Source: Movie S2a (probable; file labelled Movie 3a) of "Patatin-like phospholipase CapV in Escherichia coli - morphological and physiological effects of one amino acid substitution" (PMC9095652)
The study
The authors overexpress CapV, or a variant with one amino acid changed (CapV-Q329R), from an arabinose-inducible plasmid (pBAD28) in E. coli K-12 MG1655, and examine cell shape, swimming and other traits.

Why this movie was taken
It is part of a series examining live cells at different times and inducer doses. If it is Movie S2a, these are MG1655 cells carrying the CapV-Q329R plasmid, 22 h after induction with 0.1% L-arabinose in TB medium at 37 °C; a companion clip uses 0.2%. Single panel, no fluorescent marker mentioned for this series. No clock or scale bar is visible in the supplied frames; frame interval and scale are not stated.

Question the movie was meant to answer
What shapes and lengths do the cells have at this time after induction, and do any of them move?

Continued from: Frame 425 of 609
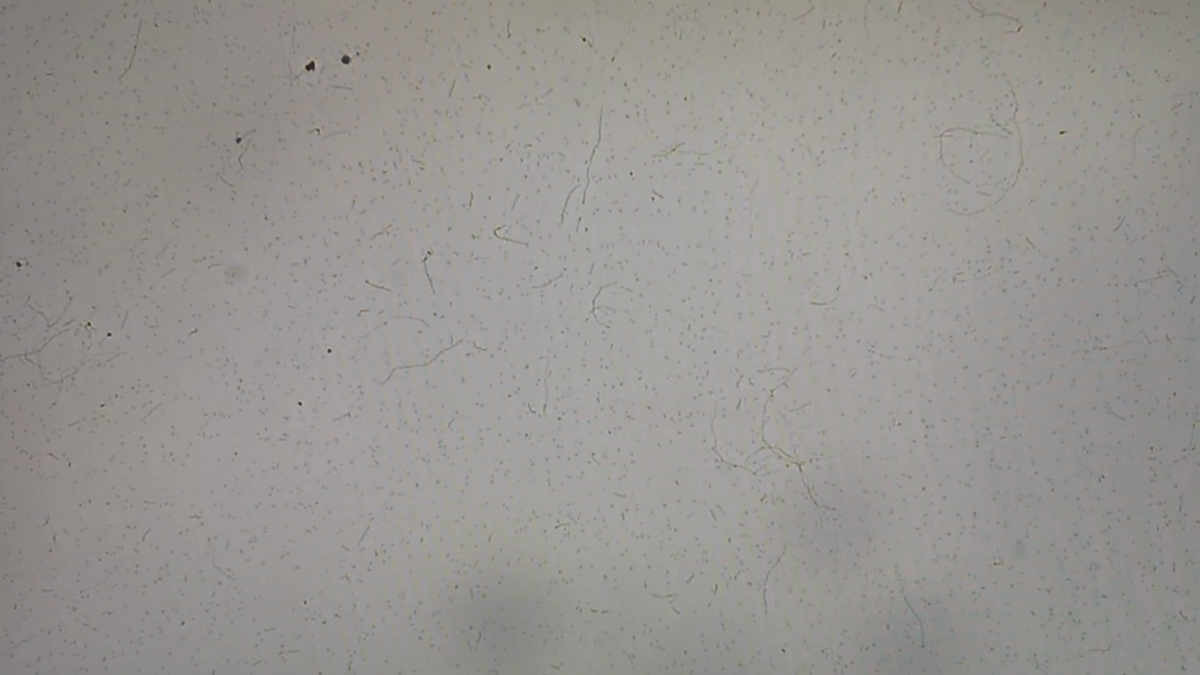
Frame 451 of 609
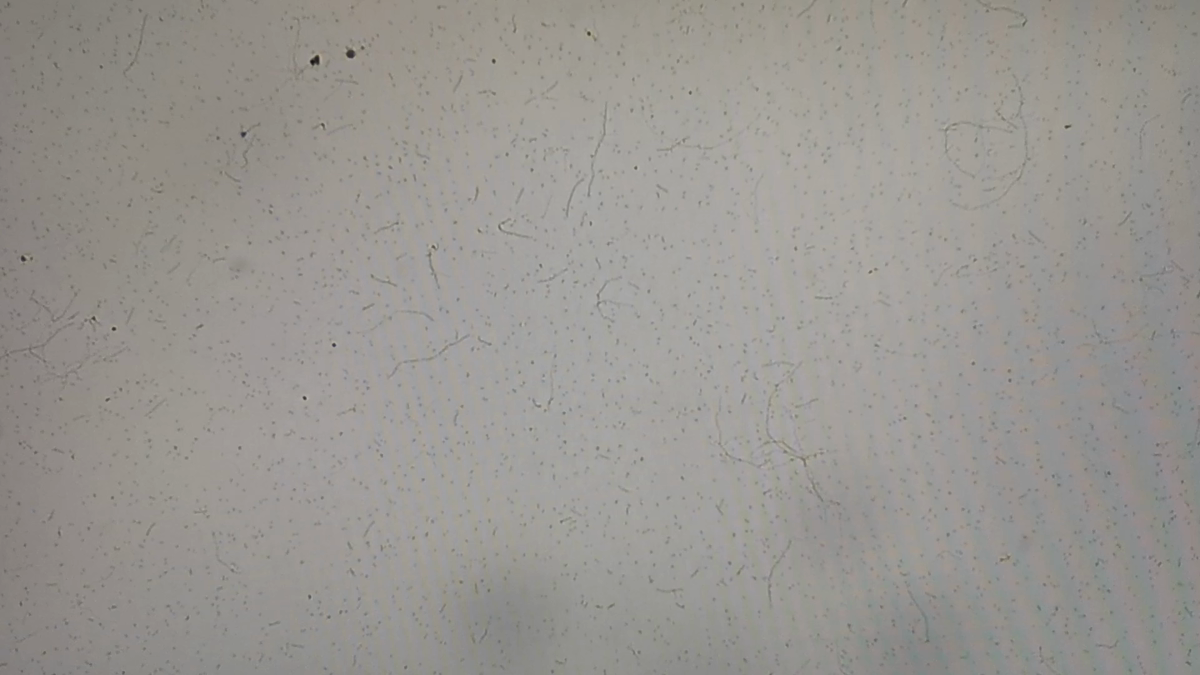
The anchored filaments change little, and the clearest independent motion is again the short rod in the loop's lower gap. It turns through horizontal in the same sense as before while its centre stays put. Most other short rods below the loop keep their arrangement, as stuck cells would, so this one seems attached at a point that lets it rotate.

The far-right arm and the straight filament hold their angles, and the curved filament left of centre sinks only slightly further, as expected now that the liquid is nearly still. The hook at the oblique piece beside the loop's crossing is less marked, so it may have been a thermal fluctuation or a small neighbour lying against it.

Loop, knot, hooked cell, long straight filament, debris and out-of-focus shadows creep by nearly the same distance, which is camera movement. The far-right and lower-right filaments look fainter, but banding there prevents reading this as shortening or lysis. I see no fast run, visible division or measurable elongation.

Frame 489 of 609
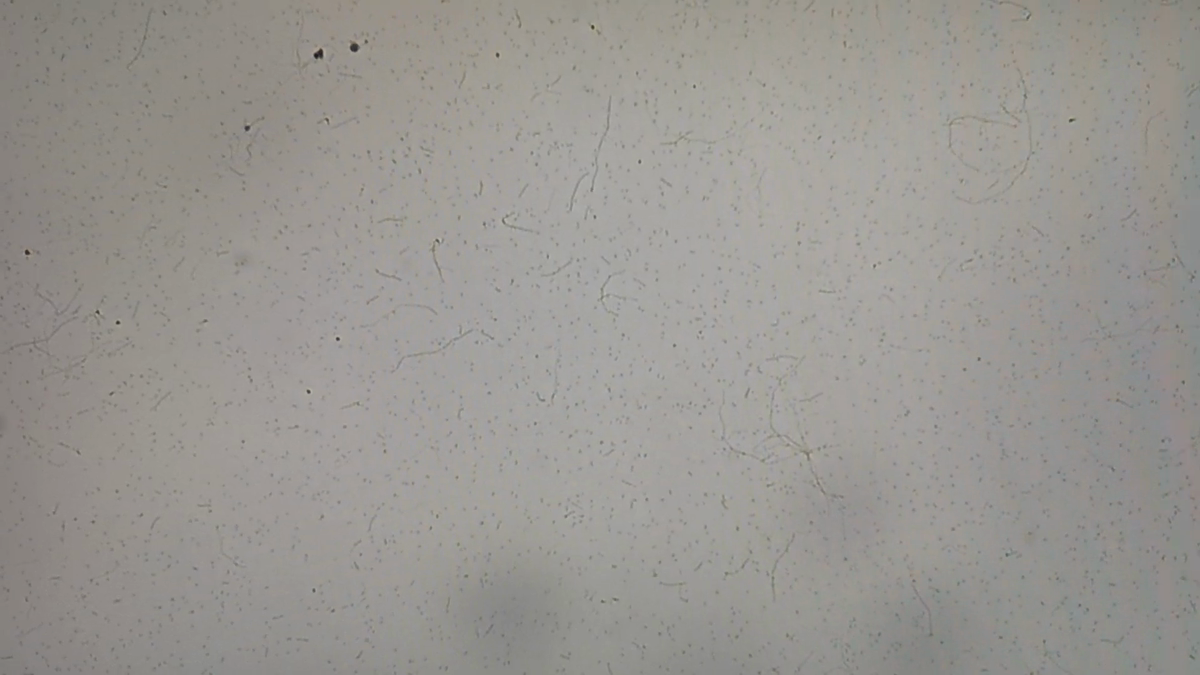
One short cell is turning steadily in place while the filaments around it stay still. The rod in the loop's lower gap swings about 30 degrees further in its usual sense, from nearly horizontal to oblique, without its centre moving. Turning that rarely reverses is not what Brownian motion gives. A cell pinned by a flagellum, with the motor turning the body, would do it, although this turn is slow; in other work tethered E. coli are used in just this way to read the motor (PMC6079164). A local eddy is the alternative, but nearby short cells do not circle.

The far-right and lower-right filaments that had looked fainter are distinguishable again where banding eases, so nothing there lysed. The far-right rods form a more open wedge because a short rod at the tip of the long arm changes angle, not because a cell grew.

Loop, knot, debris and out-of-focus shadows creep together with the camera. I see no fast run, division or measurable elongation.

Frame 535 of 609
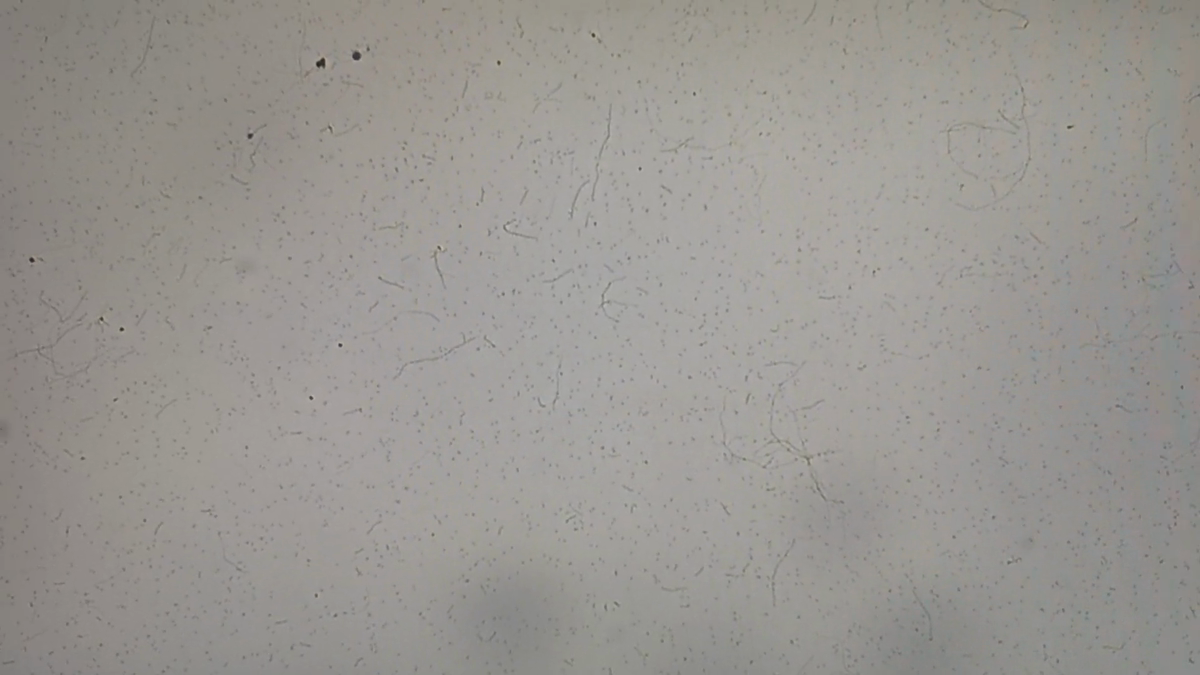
The rod in the loop's lower gap turns faster now, still in one sense and on one spot. It starts oblique, swings through upright and leans clearly the other way, about 70 degrees in all, and remains visible to the end. Its surroundings, including the outer arc of the loop and several stuck short cells, do not turn with it. A sustained one-way turn about a fixed centre suggests a tethered cell driven by its own motor, though one such cell is thin evidence, and no flagellum can be seen.

The filaments stay held. Loop, knot, straight filament, debris and out-of-focus shadows share a slow downward creep, but cells near the top move farther than those near the bottom, and the left and right sides edge slightly together. Inert debris follows this pattern, so it is a small change in magnification.

The far-right arm keeps nearly the same angle. I see no fast run, division or measurable elongation.

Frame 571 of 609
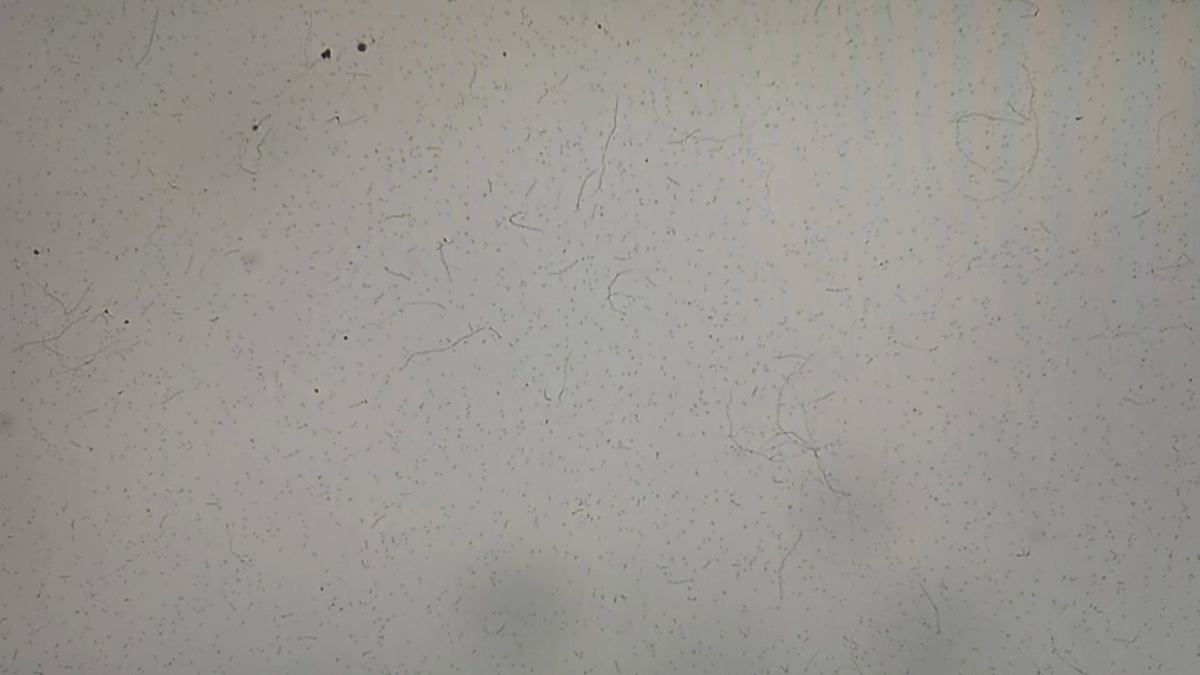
The rod in the loop's lower gap goes on turning, about 60 degrees in this short interval and in the same sense, from leaning to nearly horizontal. This is its fastest stretch, and it comes while the liquid around it is almost still, so the earlier currents cannot be what drives it. Motor torque on a tethered cell remains the best guess; slow diffusion would not keep one direction.

The filaments stay held. All cells and inert debris creep the same way, but those near the top move farther than those near the bottom, and those on the right farther than those on the left, so the population spreads slightly. This is a small change in magnification, and a tiny gain in apparent length cannot be read as elongation.

The small arched filament near the centre looks more smoothly hooked, but a short rod turning beside its upper end may account for that. It gains no ground on its neighbours. No fast run and no division is visible.

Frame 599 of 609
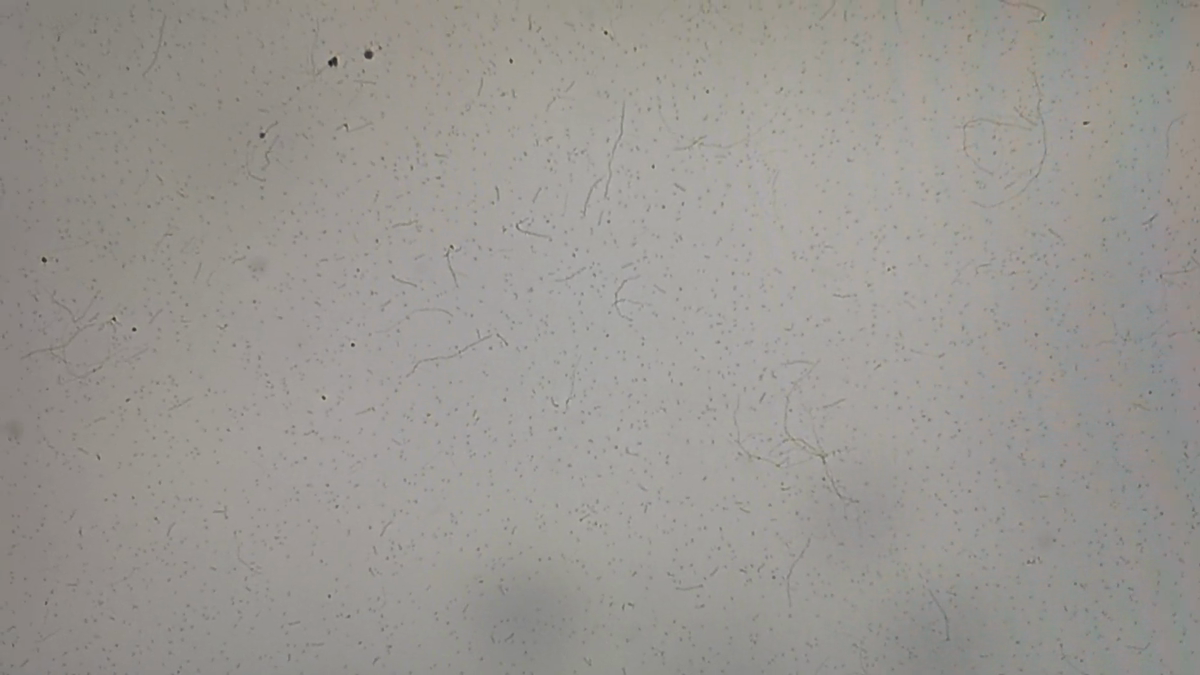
The short rod in the loop's lower gap keeps turning while the filaments hold still. It passes horizontal and rises to an oblique angle, about 40 degrees more in the same sense, and stays in view with its centre in place. It has now come back to roughly the orientation it had early in the movie after about a full turn, which no other short rod I can follow has done on one spot.

Loop, knot, hooked cell and inert debris hardly shift for most of the interval, then step together in the opposite direction within the last few frames. The step is nearly equal across the field and includes the out-of-focus shadows, so it is a jolt to the camera.

Near the end of the movie the filaments remain long and intact, without visible division, measurable growth or directed runs. That argues against vigorous swimming by filaments here, but does not show that flagella are absent.

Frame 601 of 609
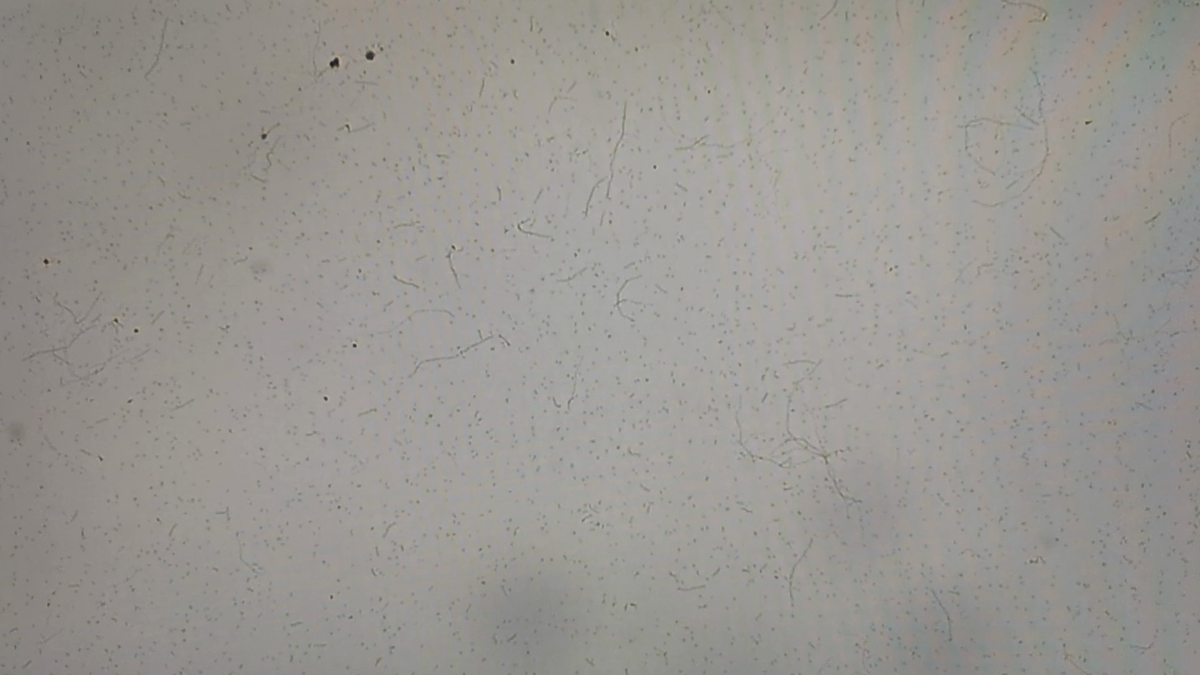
The cells do not visibly change over these two frames: loop, knot, hooked cell, inert debris and out-of-focus shadows shift together by the same very small amount, so the camera moved and not the filaments. An interval this short leaves almost no time for growth or septation, so the lack of either says little about wall synthesis or division here.

The short rod in the lower gap of the loop keeps its place and its oblique angle; two frames are too few to show the slow turning it has made so far. The faint crossed filaments at the far right stand out a little better, but the banding across them also shifts, so this is not evidence of lengthening or new contact between cells.

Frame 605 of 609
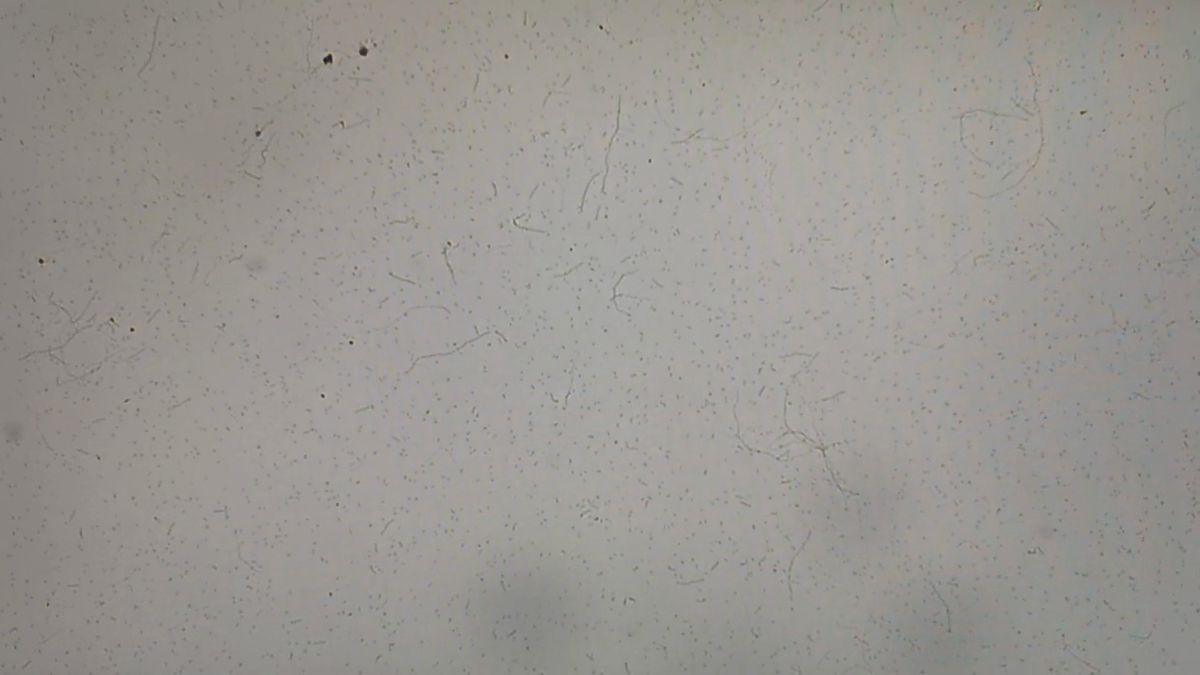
The filaments are still held, and this time the whole picture turns slightly as a rigid body. After almost no movement, loop, knot, hooked cell and inert debris step together abruptly. Those on the right rise more than those on the left, while those near the top move sideways more than those lower down. That pattern is a rotation of about half a degree combined with a shift of the camera. Neither flagella nor flow would turn cells, debris and out-of-focus shadows in step while preserving the loop's outline and the knot's arms. Changes in filament angle are therefore evidence of bending or pivoting only when measured against neighbours.

The short oblique rod in the loop's lower gap stays in place relative to the loop through the step. Several faint filaments and short cells soften at the same time, as motion blur would cause, so this is not departure or lysis. I can follow no fast run, division or elongation.

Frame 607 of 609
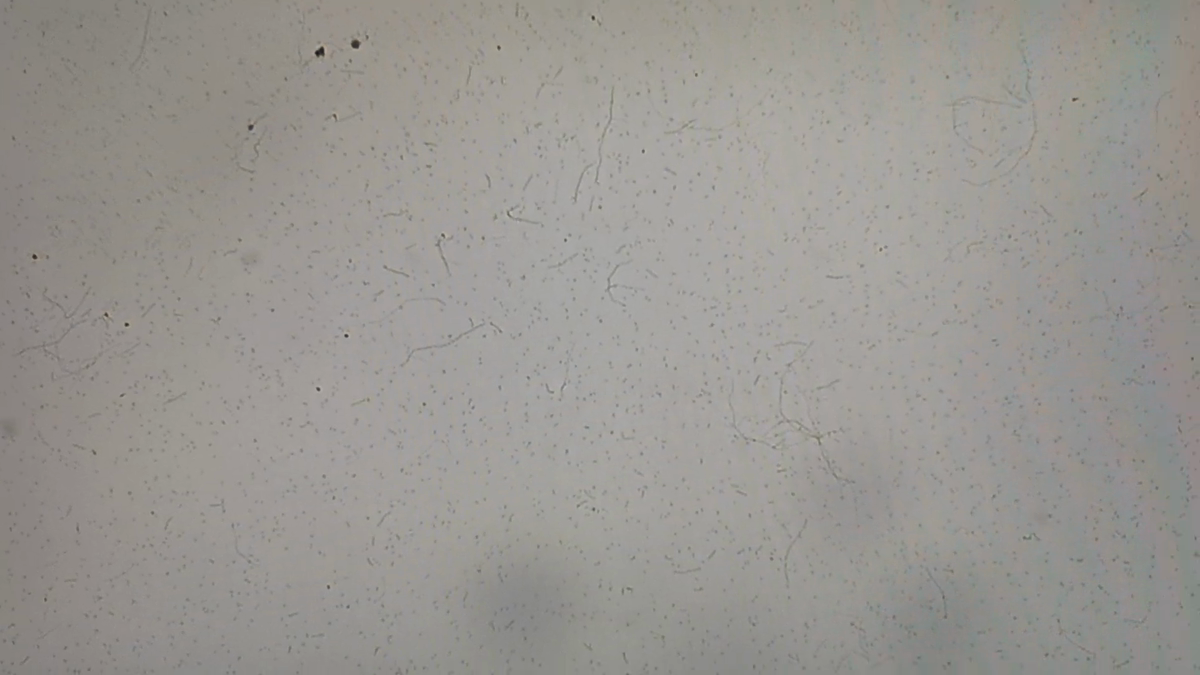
The filaments are again moved with the picture rather than swimming, and the population continues to turn in the same sense, by another half degree. Cells and inert debris toward the right rise about twice as far as those toward the left, while those near the top move sideways more than those near the bottom. That is a small rigid rotation plus a shift of the camera, not flagellar thrust. The loop, the knot's arms and the long straight filament keep their shapes through it.

The short oblique rod keeps its place in the loop's lower gap at much the same angle. Near the centre, a small hooked filament shows a faint, straighter extension upward. It appears too quickly for wall growth, so tilting into focus or restored contrast is likelier. I can follow no fast run or division.

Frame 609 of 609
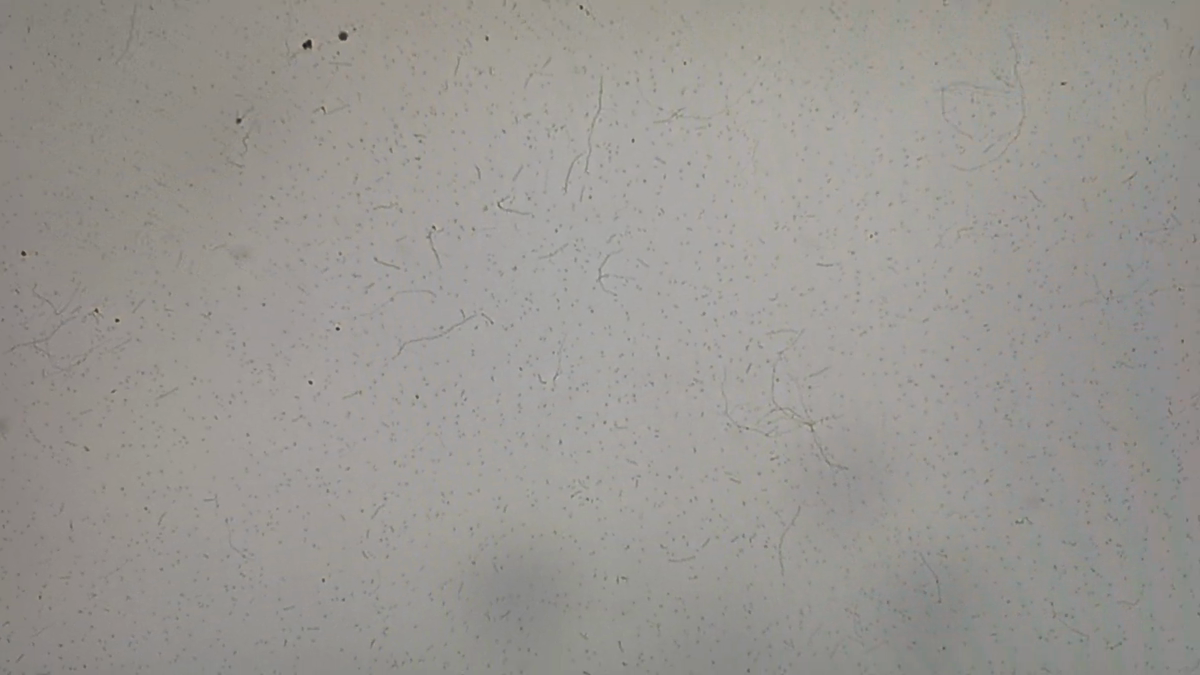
The movie ends with the filaments still held and the picture turning about them. The same small rotation plus shift continues: cells and debris on the right rise several times farther than those at the far left, and those near the top move sideways about twice as far as those near the bottom. Loop, knot and straight filament keep their shapes. The oblique rod in the loop's lower gap keeps its place.

At the far right, the crossed filaments suddenly show clearer arms. Wall growth could not add length in a frame or two, so reduced banding or better focus probably reveals cell already there.

Overall, the population mixes very many short cells with a few intact filaments, as expected if some cells elongated without dividing. Filaments moved only where liquid pushed or pivoted them, and I see no brisk swimming by filaments or short cells. One tethered-looking rod that made about a full turn is the best hint of a working motor. The movie cannot show how CapV might block division.

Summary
E. coli elongates by inserting wall along its sides and divides when an FtsZ ring at midcell builds a septum. If division stalls while elongation continues, a filament forms. The interval is unknown, so times are frame numbers. From frame 1 most cells are dots or short rods, while a minority are filaments, some tens of short-cell lengths, including a knot of arms and a large loop made of at least two overlapping filaments. At first a current carries the free short cells all one way; it decays and has almost stopped by about frame 197. Filaments held at one end lean downstream with it, while debris, knot and loop stay put. A second, brief pulse in another direction sweeps the free cells at about frames 343–351, and the same kind of filaments respond again. Displacements shared by cells, debris and out-of-focus shadows are camera motion, including magnification changes near 535–571 and rotation at 601–609. One short rod in the loop's gap turns in place, mostly one way, for about a full turn. I saw no division, lysis or measurable elongation. How CapV affects division is not shown.

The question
The movie answers this largely. On shape, frames 1, 121, 425 and 609 show many short cells mixed with few straight, hooked, looped and entangled filaments, although tilt, blur and unresolved septa limit length measurement. On movement, no filament swims: those that move are pushed or pivoted by liquid. Short cells do not swim briskly either. After the current stops, cells following straight fast paths are practically absent, whereas companion clips of short rods show many moving quickly on scattered headings. A few dozen dots creep straight, about a short rod's length per 40 frames, by weak propulsion or local currents. Strain, dose and time stay uncertain: labels in this series do not match their contents (the file labelled Movie 1a is a fluorescence clip), and by file order this could be CapV-Q329R at 6 h instead of 22 h. So the loss of swimming and the filaments fit the variant but cannot be credited to it.

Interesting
First, very long filaments coexist with many short cells. Uneven arabinose uptake (which is known to spread pBAD output between cells, PMC3711423), plasmid loss or recovery as arabinose is consumed could explain this. The mixture is certain, its cause a guess. A co-expressed reporter, plasmid plating and single-cell tracking in a strain that cannot metabolise arabinose would separate these.

Second, the two currents act as an unplanned pulling test. Filaments in the upper left corner, at the centre, below the knot and at the far right lean with the first, and the far-right arm and the curved filament left of centre shift again after the second. I am confident of the flow and of partial attachment, not of what attaches them. Controlled flow with adhesin and flagellum-less mutants would test it.

Third, the rod in the loop's gap turned about 370 degrees on a fixed centre, fastest after frame 489, when the liquid was nearly still. Of 80 short rods followed, typical net turns were about 30 degrees. A tethered flagellar motor would explain it, but one slow cell is weak evidence. Flagellar staining, or the same test in a motor mutant, would decide.

